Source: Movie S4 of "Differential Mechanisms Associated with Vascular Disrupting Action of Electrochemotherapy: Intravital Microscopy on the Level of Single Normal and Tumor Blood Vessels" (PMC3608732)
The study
The authors grow human HT-29 colorectal carcinoma tumors in dorsal skin window chambers in living, anaesthetised SCID mice. By intravital fluorescence microscopy they follow blood vessels after electric pulses alone (EP) or pulses combined with the drug bleomycin (electrochemotherapy, ECT).

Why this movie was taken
It is the ECT case. Bleomycin (100 µg) was injected retro-orbitally 3 min before EP (8 square-wave pulses, 1300 V/cm, 100 µs, 1 Hz). A 70 kDa fluorescein-labeled dextran was injected by the same route 1 min after EP. Frames are greyscale and brightness is dextran fluorescence; the authors count vessels in which dextran is detected as perfused. Single panel, 80× magnification, tumor not outlined in the frames seen. The printed clock counts from EP, 100 s to 58 min; the protocol images every 20 s at first, then every 2 min. Scale bar 500 µm.

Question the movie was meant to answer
Does dextran injected after ECT reach the tumor's blood vessels, and if so when and where?

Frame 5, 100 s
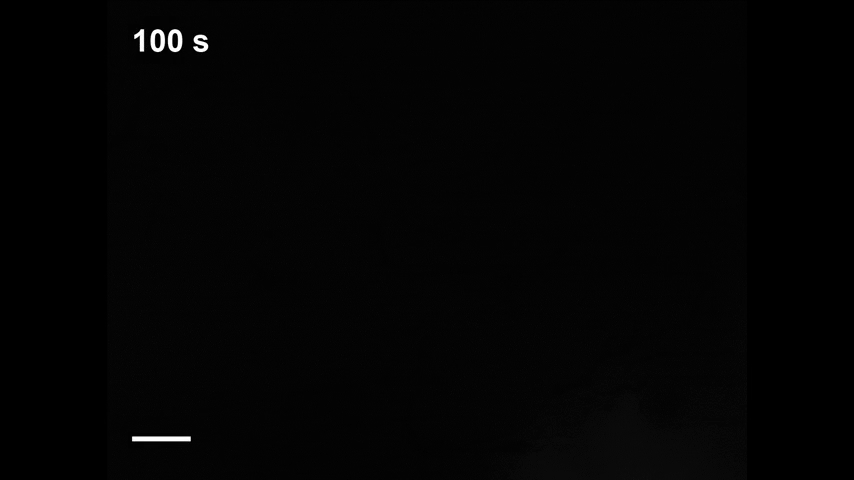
The tissue is mouse skin carrying a human HT-29 carcinoma, fed by host arterioles, capillaries and venules that join the tumor's own irregular vessels. Endothelium lines these vessels, smooth muscle sets arteriolar width, and heart-driven pressure carries blood through. A 70 kDa dextran normally stays mostly in plasma, so it reports first flow and then barrier function. In mouse skin, other permeabilizing pulses constricted arterioles by about 70% at once and made vessels leak dextran (PMC3464392), while bleomycin, once inside cells, cuts DNA and kills over hours to days. The experiment therefore asks whether blood still delivers the tracer.

At 100 s, about 40 s after dextran injection, no vessel here is detectably filled. In this study's untreated control, vessels are already filled 20 s after injection, and a lower-magnification movie of this same site shows large host vessels outside the field bright at 1 min. Tracer has therefore reached the circulation, and blood is being kept out locally, probably by arteriolar constriction. A few vessels show as faint dark lines, probably because hemoglobin in retained blood absorbs light.

A diffuse glow in one corner strengthens and spreads from about 60 s, so it is not fixed autofluorescence. It lies beside one of those filled host vessels, which ends just outside the field, so it is probably dextran light from that vessel rather than perfusion here.

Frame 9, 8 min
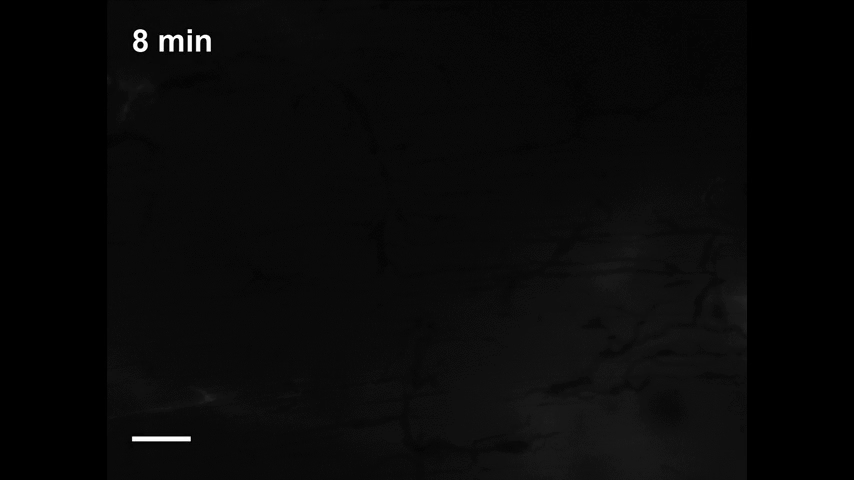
Dextran is now reaching the tissue, but almost none enters the vessels in view. No vessel had filled by 2 min; by 4 min tracer lit a short, thin vessel near one margin. That streak broke into spots by 6 min, the brightest about 0.9 mm farther along, and then brightened back toward the margin by 8 min, suggesting halting flow that advances and stalls. At another margin, a bright branched patch replaced part of a dark vessel by 8 min, so tracer probably displaced or mixed with its retained blood.

The other vessels, including fine parallel ones that are probably muscle capillaries, stay dark and stand out against a brightening background. They apparently still hold tracer-free blood seven minutes after injection. Because tracer is plainly in the circulation and arriving at the edges, local constriction or stasis explains their darkness better than slow delivery does.

The glow spreads and strengthens well beyond its original corner and appears at other edges too. Light from the filled host vessels just outside the field probably contributes, together with dextran in deeper perfused vessels or leaking from any of these; these frames cannot separate the sources.

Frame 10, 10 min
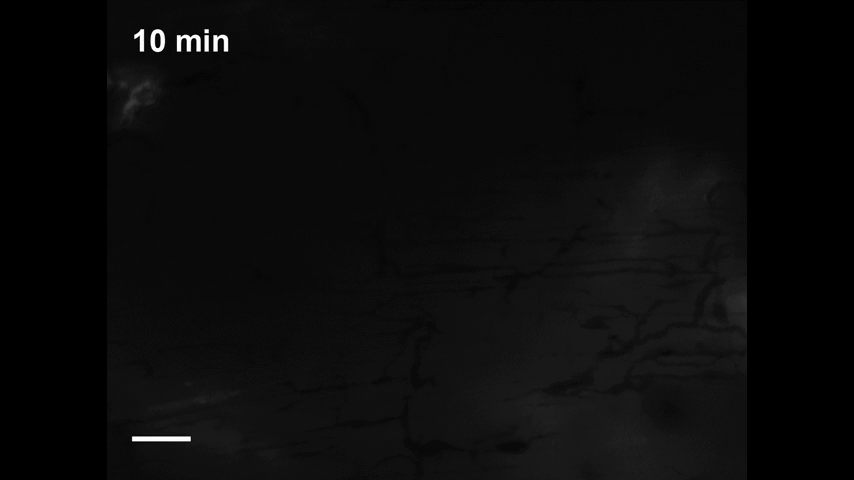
Dextran is accumulating at the few entry points faster than it moves into the connected vessels. The branched patch at the margin brightens strongly and gains a soft halo, while the dark vessel beside it does not fill along its length. At lower magnification this site at 10 min shows a thin lit vessel running from a large host vessel to exactly this patch and ending there, so blood is probably being fed from that side and halting at the edge of the blocked network. The halo could be tracer leaking through a wall made permeable by the pulses, or light scattered from a brighter vessel.

The thin lit vessel has lost its brightest spot and sharp line, leaving blurred streaks and new diffuse glow alongside. Its tracer may have moved on, leaked out, or both; sustained through-flow is not evident.

The deeper glow also spreads, revealing more vessels in silhouette, including branches and parallel capillaries. These are probably existing vessels against a brighter background, not new or refilled ones. The host tissue around the field is already brighter than the field itself, so the vessels here form part of a poorly filled island within perfused skin. That strengthens the case for local stasis. Constriction upstream remains the likely cause, but clotting or raised tissue pressure could contribute.

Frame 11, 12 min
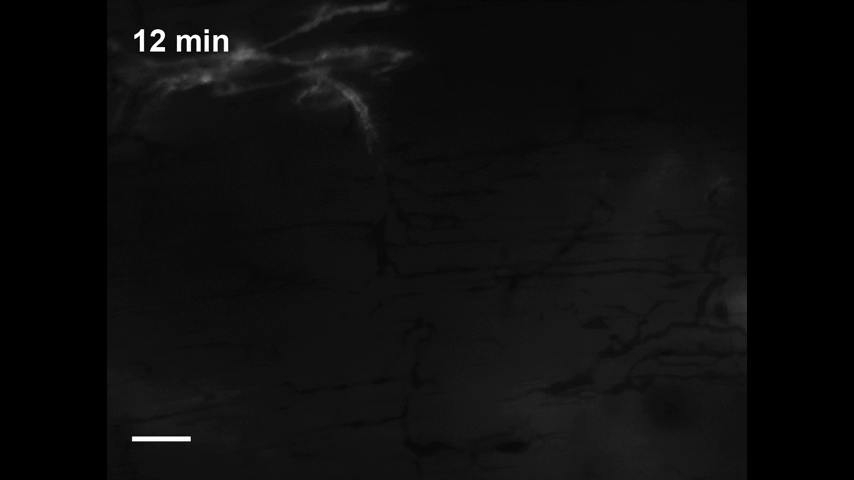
Blood flow is restarting in one part of the network. Dextran now fills a branching set of vessels near the margin where the bright patch stood, including upper branches not seen before and the upper part of a curved vessel that was dark at 10 min. Its signal fades out partway along, and the same vessel continues dark to its next junction, so tracer-bearing plasma has probably reached retained blood there. Tracer spread roughly 2 mm within two minutes, an average of about 20 µm/s, far slower than normal arteriolar flow unless it started late in the interval. An upstream constriction is probably relaxing, although a dislodged plug could also reopen the path.

The original patch has dimmed, so much of its dextran was probably mobile in the vessel rather than fixed in the tissue. Fill is ragged and blurred, consistent with plasma mixing among packed red cells, some leak, or both.

Elsewhere vessels remain dark and the earlier thin streak has faded, so reperfusion is still local.

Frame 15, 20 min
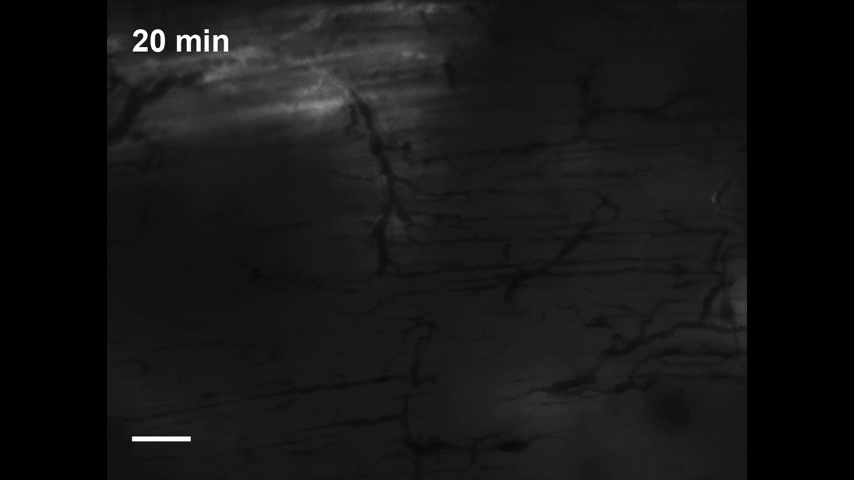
The curved vessel is probably losing dextran through its wall, so the inflow seen at 12 min has not become normal perfusion. By 14 min tracer had moved about 1 mm farther, past the fork to near the next junction, and briefly lit a side branch, while a ragged glow appeared beside the vessel and both limbs of the fork. By 16 min the stretch that had been bright was dark inside and bordered by fluorescent tissue.

Plasma has probably escaped through an abnormally permeable endothelium, leaving packed red cells that absorb light. Tracer-poor blood entering the lumen could also darken it. The dextran lies in parallel streaks whose half-brightness reaches about 150–190 µm to either side of the vessel within two minutes. Diffusion at the 30 µm²/s assumed for 70 kDa dextran in skin (PMC4368817) would carry it only about 85 µm, so escaping plasma probably pushes it between muscle fibres, or filled capillaries carry part of it.

From 16 to 20 min the glow smooths, spreads and brightens in its strongest band by about a third, without further advance along the vessel. Most other vessels remain dark and more show in silhouette, including a thick one near the original entry point. Leakage may itself sustain stasis by concentrating red cells and raising tissue pressure, as proposed for pulsed tumors (PMC2361464).

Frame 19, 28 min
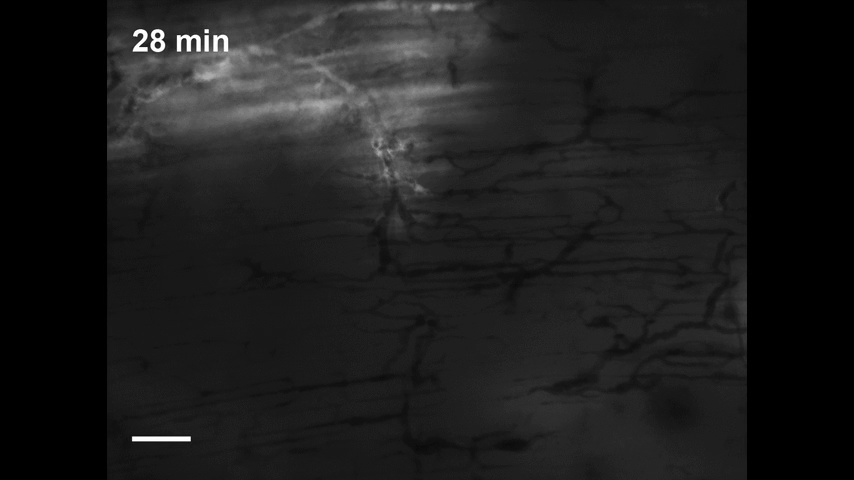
A second pulse of blood has entered the curved vessel and stalled again, so its inflow is intermittent. Tracer begins threading into the dark upper stretch by 22 min, then by 24 min fills it evenly and advances about 0.8 mm to a ragged front, short of where the first filling's glow reached. The thick vessel near the original entry point, dark at 20 min, partly fills over the same interval, so both probably share a feeder that reopened, perhaps as arteriolar constriction eased.

By 26 min a side branch takes up tracer, but the fork below stays dark and the fill's leading end has already darkened. The fill is now breaking into bright clumps and dark gaps, more so by 28 min, probably plasma pockets among aggregated red cells in slow or halted blood. Streaked glow also widens beside the vessel, roughly doubling in brightness on its far side, consistent with continuing leakage.

Refilling shows this lumen was still passable, so my 20 min idea of self-sustained stasis is weakened here; tracer-poor blood moving in may explain more of that darkening. Most other vessels remain unperfused.

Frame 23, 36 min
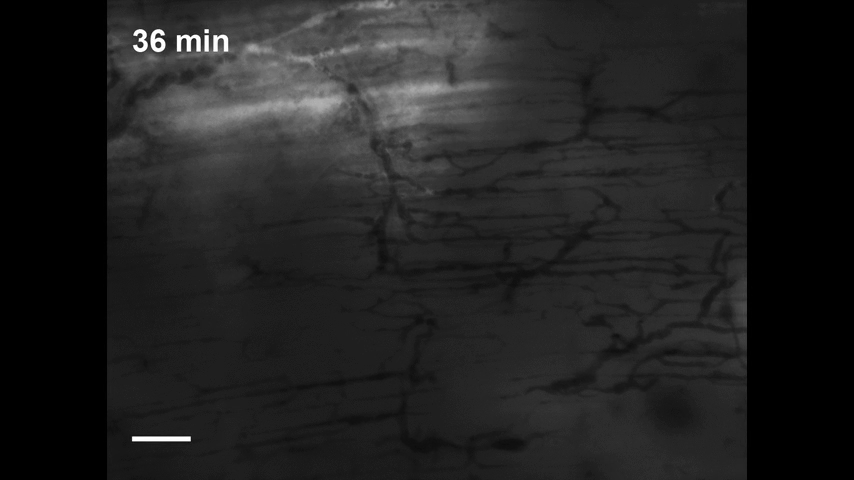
The second filling has ended like the first, with tracer lost from the lumen and no sustained flow. The curved vessel's bright clumps fade by 30 min, its lower stretch is largely dark by 32 min, and by 36 min a dark column runs from just below its upper junction to the unfilled fork. The thick vessel near the entry point also darkens, while the upper branches stay lit. Those branches may still receive blood or simply hold stalled tracer, but nothing carries on downstream.

The lower stretch darkens before the upper one, which argues against a washout from upstream; fresh blood should also still carry dextran. Retained blood has probably slipped back from the fork as feeding pressure fell, while plasma leaked out and left red cells behind. Thin bright edges along the dark lumen at 32 min and the persisting streaked glow fit leakage but do not prove it. The tracer-poor blood I invoked earlier is therefore more likely local than newly delivered.

Other vessels remain unperfused even as the tissue between them brightens, by more than a third beside the curved vessel, so dextran keeps accumulating or spreading around vessels that do not carry it.

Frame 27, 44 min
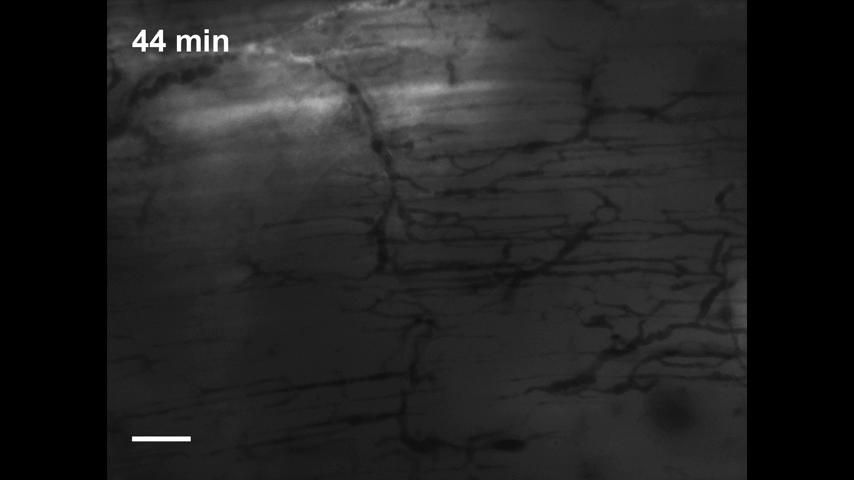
The curved vessel remains stalled, with no third filling in these eight minutes. Its dark column becomes slightly smoother and reaches almost to the upper junction, and its small lit side branch fades. Red cells are probably packing together as remaining plasma leaks out or drains away; stacked red cells were found in mouse skin vessels 1 h after other permeabilizing pulses (PMC3464392). Above it, the upper branches dim and break into spots, while a short segment at the junction stays lit throughout and is brightest at 44 min. Tracer there is probably trapped or shifting in small, halting movements without enough driving pressure to enter the vessel below.

The streaked glow barely changes while the neighbouring lumen stays dark, which strengthens the case that much of this dextran lies outside the vessel. At the tissue diffusion rate assumed for 70 kDa dextran in skin (PMC4368817), it would spread only about 170 µm in this time, so slow clearance is expected, although stagnant filled capillaries could still contribute. Elsewhere the tissue keeps brightening, by nearly a fifth in distant parts of the field, so dextran is still spreading or leaking from somewhere. The thick entry vessel has not refilled, and the rest of the network stays dark, so reperfusion remains local and unsustained.

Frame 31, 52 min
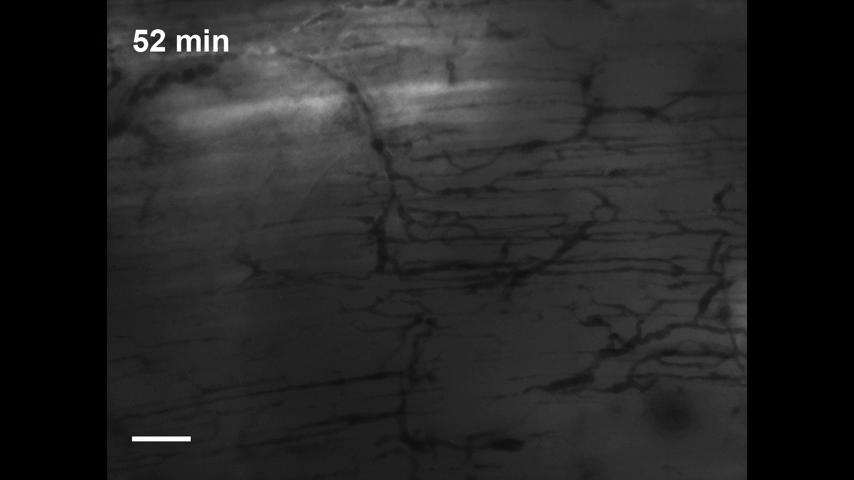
The curved vessel's stall is spreading upstream, with the upper junction now losing its tracer as well. The short junction segment stays lit through 48 min, shrinks to a spot by 50 min and is dark by 52 min, so the dark column reaches about 0.4 mm farther toward the entry point. Neighbouring upper branches also lose their tracer, and parts of them turn from bright to dark lines by 50–52 min. Fresh blood should still carry dextran, so red-cell-rich blood already retained here has probably shifted or slipped back as feeding pressure fell, with plasma leakage perhaps adding to it.

The streaked glow beside the vessel hardly changes while the lumen it borders empties of tracer, which further supports dextran held in the tissue. Tissue farther away is still brightening slowly, yet the fork, the thick entry vessel and the rest of the network remain dark. At 52 min even the one partly reopened path shows no sustained perfusion.

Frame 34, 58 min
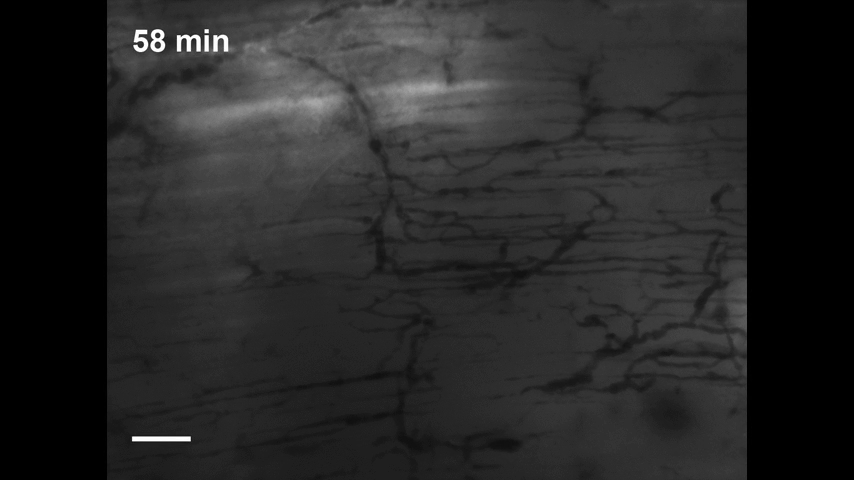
The network remains almost without flow, and the one reopened path ends the hour shut down again. The curved vessel's upper stretch, still edged by faint tracer at 52 min, becomes a slightly darker, more continuous column up to the point where the upper branches meet, probably as its last plasma drains or leaks away and red cells are left behind. A spot at that meeting point brightens at 56 min and fades by 58 min without feeding the vessel below, so some tracer may still shift there, but too little to call a third surge.

The streaked glow persists at an almost constant level beside the dark lumen, consistent with leaked dextran clearing slowly from tissue without flow.

Dextran therefore entered a few vessels near the margins, with partial fills around 12–14 and 24 min, but perfusion was never sustained, while the tissue around the dark vessels brightened through most of the hour. Early constriction followed by leak and stasis is the likely sequence. This movie cannot separate bleomycin's contribution from that of the pulses, nor tumor from host vessels.

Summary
Arterioles set how much blood enters this network, and endothelium keeps 70 kDa dextran mostly in plasma, so the tracer reports inflow first and leakage later. At 100 s, about 40 s after dextran injection, no vessel here is detectably filled, although large host vessels just outside the field already are. Through 10 min, tracer enters only short segments near the margins, while other vessels appear as dark silhouettes, probably holding tracer-free blood in stasis. Inflow partly restarts at 12 min, when upper branches and part of a curved vessel fill. By 14 min tracer reaches the fork below, but the lumen darkens by 16 min beside a new streaked glow. A second, shorter filling at 22–24 min breaks into clumps by 26–28 min and is largely lost by 36 min. The dark column then extends upstream, and at 58 min the path is again almost free of tracer, while the surrounding tissue has brightened through most of the hour. Constriction that eases intermittently, followed by plasma leakage and red-cell packing, is the likely sequence; the movie does not resolve constriction or cells directly.

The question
Partly answered. Dextran reaches some vessels late, locally and briefly: marginal segments from 4–8 min, then the upper branches and curved vessel around 12–14 and 24 min. The lumen below the fork and most other vessels never visibly fill. The 100 s and 10 min frames show the delay, 14 min the furthest reach, 24–28 min the second filling and its break-up, and 44 and 58 min its loss. Whether these are tumor vessels is unclear, because the tumor is not outlined and the parallel capillaries suggest host muscle. Deeper vessels may also be perfused unseen. In companion movies, untreated vessels are filled by 20 s, and an EP-alone tumor refills much of its network by about 14–18 min and stays partly lit to 58 min. A second ECT tumor, already filled before the pulses, loses its tracer from most vessels by about 12 min and does not recover within the hour. That fits a longer block with bleomycin, but with one or two animals per treatment it remains suggestive.

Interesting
1. The curved vessel fills twice, and after the second filling its lower stretch darkens before the upper. Unstable feeding pressure may let retained blood slip back. Confidence: high for intermittent filling, low for backflow. Test: track labeled red cells at high frame rate while measuring feeder diameter, with and without a vasodilator.

2. Streaked glow appears beside the vessel by 14 min, about 150–190 µm to either side within two minutes, and persists to 58 min while the lumen is dark. That is faster than the roughly 85 µm expected from simple diffusion, so plasma may be driven between muscle fibres. Confidence: moderate for leakage, low for bulk flow, since out-of-focus capillaries could contribute. Test: optical sectioning with labeled endothelium and dextrans of several sizes.

3. Large host vessels at the border carry tracer by 1 min, and one ends abruptly beside the corner that glows first, yet the vessels inside stay dark. The block may follow the region reached by the electric field. Confidence: high that the block is local, low about what sets its edge. Test: map electrode position and field strength against the unfilled area, with tumor cells labeled.

